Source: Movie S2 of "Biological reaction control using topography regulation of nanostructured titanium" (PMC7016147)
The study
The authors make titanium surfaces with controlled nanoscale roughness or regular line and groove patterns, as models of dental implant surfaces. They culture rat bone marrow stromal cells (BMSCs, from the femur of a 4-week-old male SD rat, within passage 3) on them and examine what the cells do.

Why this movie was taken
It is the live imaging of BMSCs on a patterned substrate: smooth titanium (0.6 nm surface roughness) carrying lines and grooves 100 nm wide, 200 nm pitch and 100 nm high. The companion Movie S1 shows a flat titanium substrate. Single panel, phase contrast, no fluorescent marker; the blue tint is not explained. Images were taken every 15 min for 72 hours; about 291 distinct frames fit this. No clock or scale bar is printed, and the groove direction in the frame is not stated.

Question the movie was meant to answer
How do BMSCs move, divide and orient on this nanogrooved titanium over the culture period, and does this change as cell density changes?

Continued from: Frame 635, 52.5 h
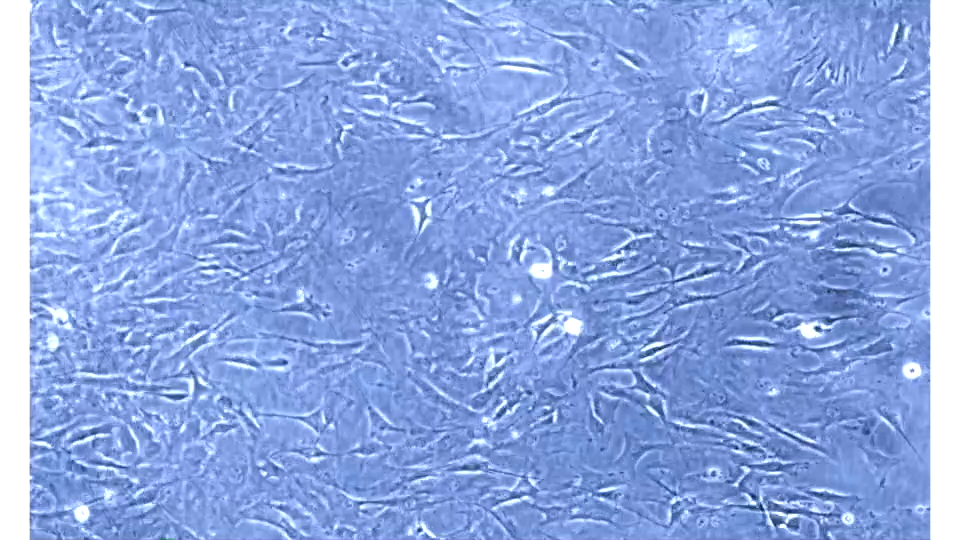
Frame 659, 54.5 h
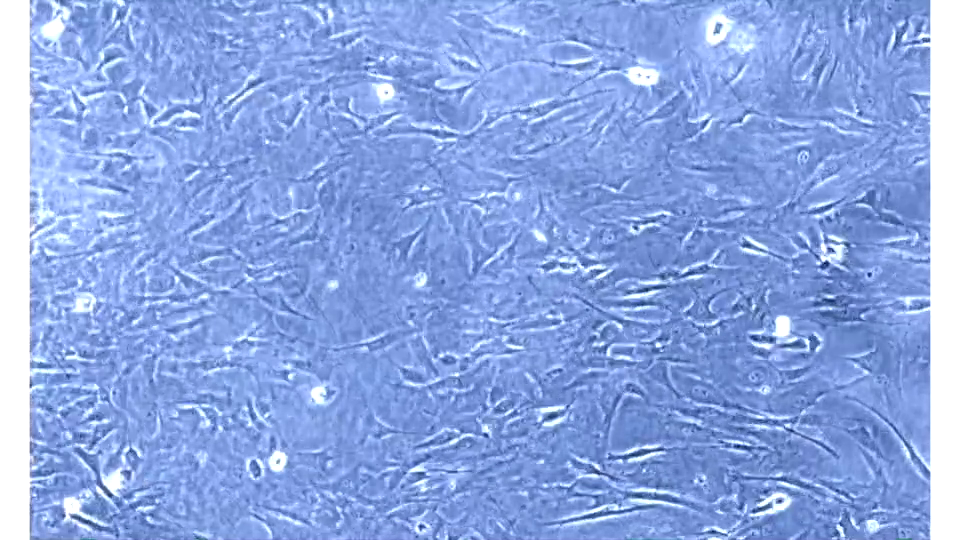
The stromal cells have started another burst of division: bright rounded cells fall to a handful at 53.1 h, then appear widely from 53.5 h. In the centre, one cell is round at 53.1–53.5 h, uneven and double at 53.8 h, and replaced by short, slim, near-axial cells by 54.1 h, so these probable daughters elongated within about half an hour. Above the right-hand files, a cell round at 53.5 h is two-lobed at 53.8 h but leaves ragged, spreading cells by 54.5 h, so repolarisation remains uneven.

Alignment also returns without mitosis. Beneath the oblique lower-right file, a spread triangular cell narrows into a near-axial spindle between 53.5 and 54.1 h and holds that shape. It probably withdrew its off-axis adhesions while keeping those along the grooves, although tension from neighbours could do the same. The oblique file itself persists, which supports local packing setting each group's exact angle.

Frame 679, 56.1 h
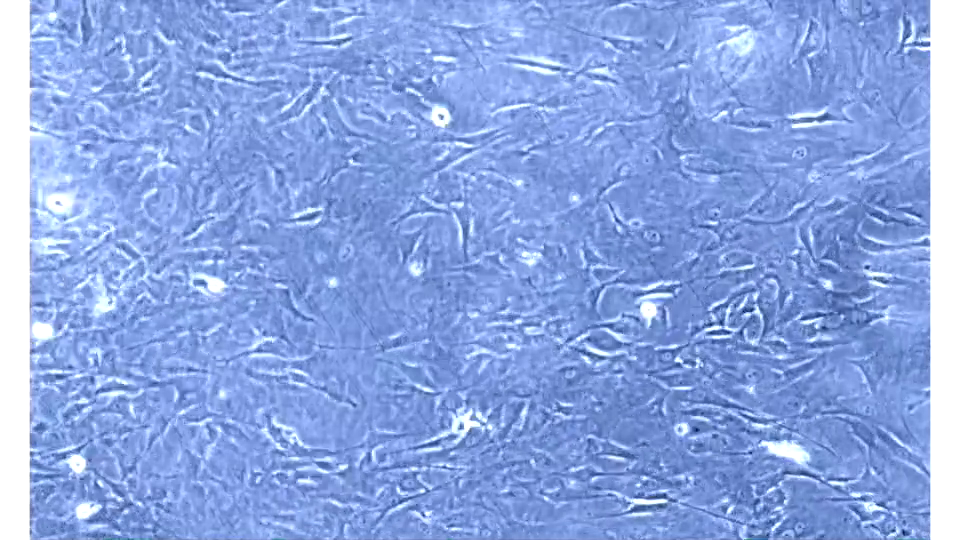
The stromal cells finish the burst that began near 53.5 h and start another, with rounded cells thinning to a handful at 55.5 h and recurring by 56.1 h. Beside the right-hand files, a cell two-lobed at 55.3 h has lost its round form by 55.5 h. Short, curved and steep cells then crowd around an oval outline already present at 54.7 h and stay there to 56.1 h. They probably pack against the curved flanks of their neighbours, so contact outweighs groove guidance there, at least briefly.

Higher on the right, where cells are less crowded, a cell that draws up bright only at 55.9 h is a single slim, near-axial cell by 56.1 h, with no second daughter visible. This may be a brief contraction rather than a division, and the cell regrips along the shared axis where contacts compete less.

In the oblique lower-right file, a cell rounds at 55.5 h with long processes still along its line, then becomes ragged by 55.9 h; division is likely, but its daughters cannot be followed. A central cell rounded at 55.0 h becomes a double, dark-centred body by 55.5 h and then pale, ragged material at 55.9 h; division followed by thin spreading is more likely than death.

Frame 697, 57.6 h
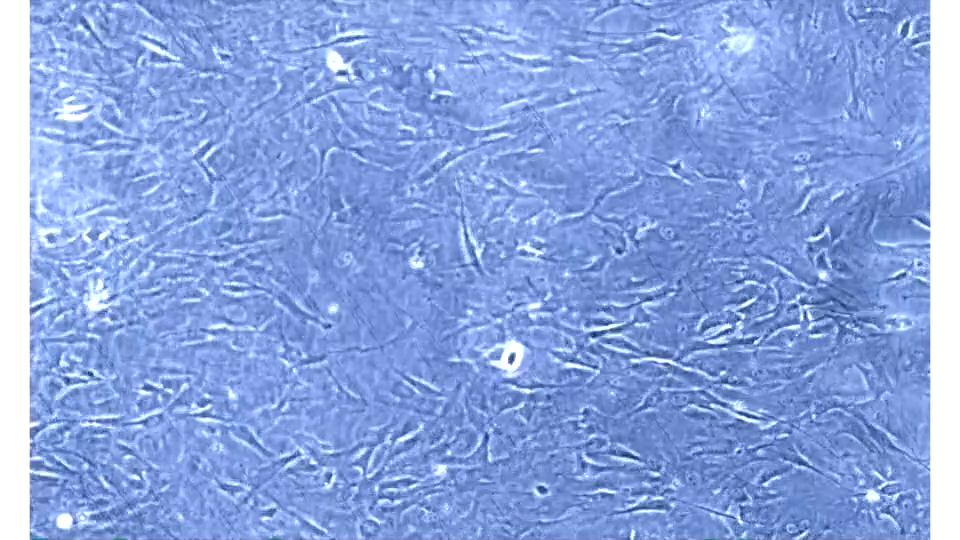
The stromal cells finish this division burst abruptly, and many newly spread cells on the right elongate into long, slightly oblique files. Most cells rounded at 56.4 h have left their sites by 56.6 h, and only one to three remain round in later frames. Beside the crowded oval, one gives way to a short, curved cell and then to slim, near-axial cells by 56.9 h, probably daughters repolarising.

The oval packing itself breaks up by 56.6 h, leaving short, variously angled cells that keep rearranging. This supports my view that contact overrides guidance only briefly there, though order has not fully returned.

Near the lower edge, slim cells lie along the axis through most of the interval. At lower left, another cell is two-lobed near 57 h, completing division more slowly. In contrast, a slim steep spindle near the centre, perhaps two cells tip to tip, stays almost across the common axis from 56.6 to 57.6 h, so the groove bias is not compulsory even where cells are less crowded. A large central cell has newly rounded, probably for mitosis.

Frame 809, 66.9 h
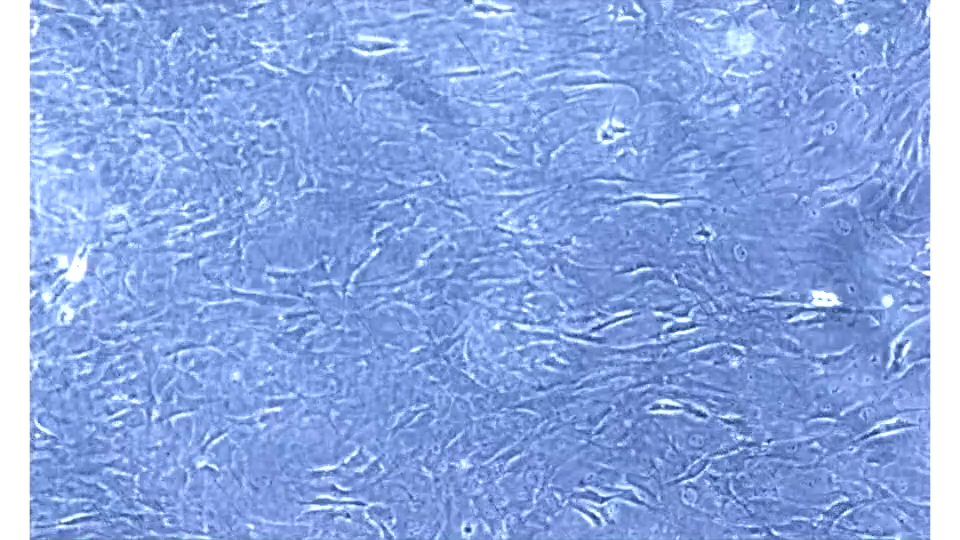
The stromal cells on the right turn crowded, curved packing into long files along the shared axis while division becomes rarer. Curved cells still ring the oval at 59.2 h, so the break-up I reported at 56.6 h was temporary. By 60.7 h near-axial cells replace the ring, and at 62.2 h they form parallel files that later thin but keep their bias. Probably cells slide past neighbours and regrip along the grooves.

Below, a cell rounded at 59.2 h is replaced by a slim, axial cell that still holds this line at 62.2 h; a second daughter cannot be made out. The oblique file has given way to cells tilted the opposite way by 63.8 h, which fits neighbours setting each group's exact angle.

On the left, short, variously angled cells form a nearly continuous layer that is less aligned than the right, so density alone does not restore order. Rounded cells rise briefly to five to seven per frame near 60 h and then mostly number one to three through 66.9 h, against about seven to eight on average between 39 and 50 h. Division has probably slowed, as contact-inhibited cells would, although thin spreading or poorer nutrition could also contribute.

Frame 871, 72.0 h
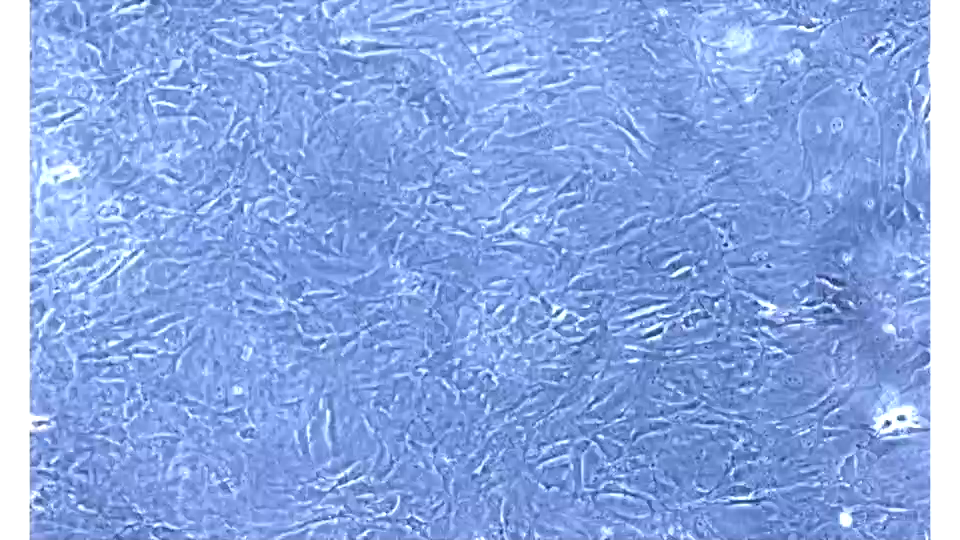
The stromal cells end the culture as a nearly continuous layer of small aligned groups, with the groove bias surviving within a patchwork set largely by neighbours. On the right, the long files break into more numerous, shorter cells, still mostly near-axial. On the left, oblique files and a steep cluster stand beside disordered cells. The average direction of both halves drifts to about 10° off the earlier axis by 72.0 h, so neighbours can turn whole groups together.

Division still feeds those files. A cell two-lobed along the axis at 66.9 h leaves two short daughters end to end at 67.2 h, which by 67.7 h are packed into a stack with slim, axial neighbours, so here the cleavage itself follows the shared direction. A round cell just below it at 68.6 h gives way to short, more varied cells by 69.4 h. Another, probably mitotic, is two-lobed at 72.0 h. No more than about five cells are round in any frame, fewer than in mid-culture, so division has probably slowed with crowding.

Among the files, a flat cell's nucleus stays in place throughout, and higher on the right slim cells curve around another flat cell. Such broad, stationary cells probably bend local order. In the flat-titanium companion field, crowded cells form local groups but share no strong common axis, with order near 0.2 at 72 h against about 0.55 here, which favours a lasting contribution from the grooves, though only one field of each was filmed.

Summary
Bone marrow stromal cells grip adsorbed protein through integrin adhesions, pull themselves along by actomyosin tension, and release most of that grip to round up and divide. At 0 h they were sparse, a mixture of spindle and stellate cells with partial alignment. By 15.4 h slim bipolar cells dominated and shared one axis across bare titanium, often without touching, and order was highest from about 18 to 30 h. This fits adhesions growing along grooves: on grooves of similar depth but wider pitch, periodontal fibroblasts align adhesions first and then their bodies [PMC2995739].

Repeated division then filled the surface. Rounded cells gave rise to daughters that respread within about 15 min to an hour, some straight onto the shared axis, others ragged or oblique first; spread cells could also turn toward the axis without dividing. From 27.8 h contacts competed with guidance: cells in bent networks and clusters left the axis, while neighbouring files kept it. Order was lost and regained locally, as when curved packing on the right became axial files between 59.2 and 62.2 h. By 72.0 h a nearly continuous layer of shorter cells formed small aligned groups, near-axial on the right and more varied on the left, with the mean direction drifting about 10°.

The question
This movie, set beside the flat-titanium one, answers it largely for orientation. On a scale from 0 for random to 1 for parallel, order rises to about 0.7 at 18–30 h, including the early crowding on the left, falls to about 0.5 by 48 h and stays near there. On flat titanium it remains near 0.2 from 20 h to the end, with local groups but no strong common axis. Guidance by the grooves is therefore likely, although there is one field per surface, the flat field starts sparser, and groove direction is unstated. Density matters in stages: first contacts leave or even reinforce the axis, later crowding makes alignment local, with the lower right falling to about 0.3 at 43 h before recovering. In carcinoma clusters, cell–cell forces likewise counteract contact guidance [PMC5394287]; here that cause is probable, not shown. Cells divide throughout, most at 40–50 h, with far fewer rounded after about 57 h. Migration speed and direction were not measured.

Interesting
First, division rose and fell with culture stage rather than in a clear rhythm. Rounded cells averaged about four or five per frame early, seven to eight between 39 and 50 h, and two or three late. The shorter bursts around this trend are no larger than independent divisions, each lasting under an hour, would give, so synchrony is not needed. The late fall probably reflects crowding. A cell-cycle reporter with cell density counted on both surfaces would test it.

Second, several mothers lying on the axis divided end to end along it (29.2–31.4, 33.1–34.1, 66.9–67.2 h), while off-axis mothers gave daughters facing other ways (8–10, 43.0–44.5 h). Retraction fibres can hand on a mother's shape in other cells [PMC7614879], but here mother and grooves usually agree. Confidence in the pattern is moderate. Holding mothers across the grooves before mitosis, with labelled chromosomes and paxillin, would separate the two cues.

Third, broad flat cells stayed put late on the right while slim cells curved around them. They may be senescent or differentiating cells that create defects in local order. Confidence is low. Senescence and osteogenic markers, plus laser removal of single flat cells, would test this.

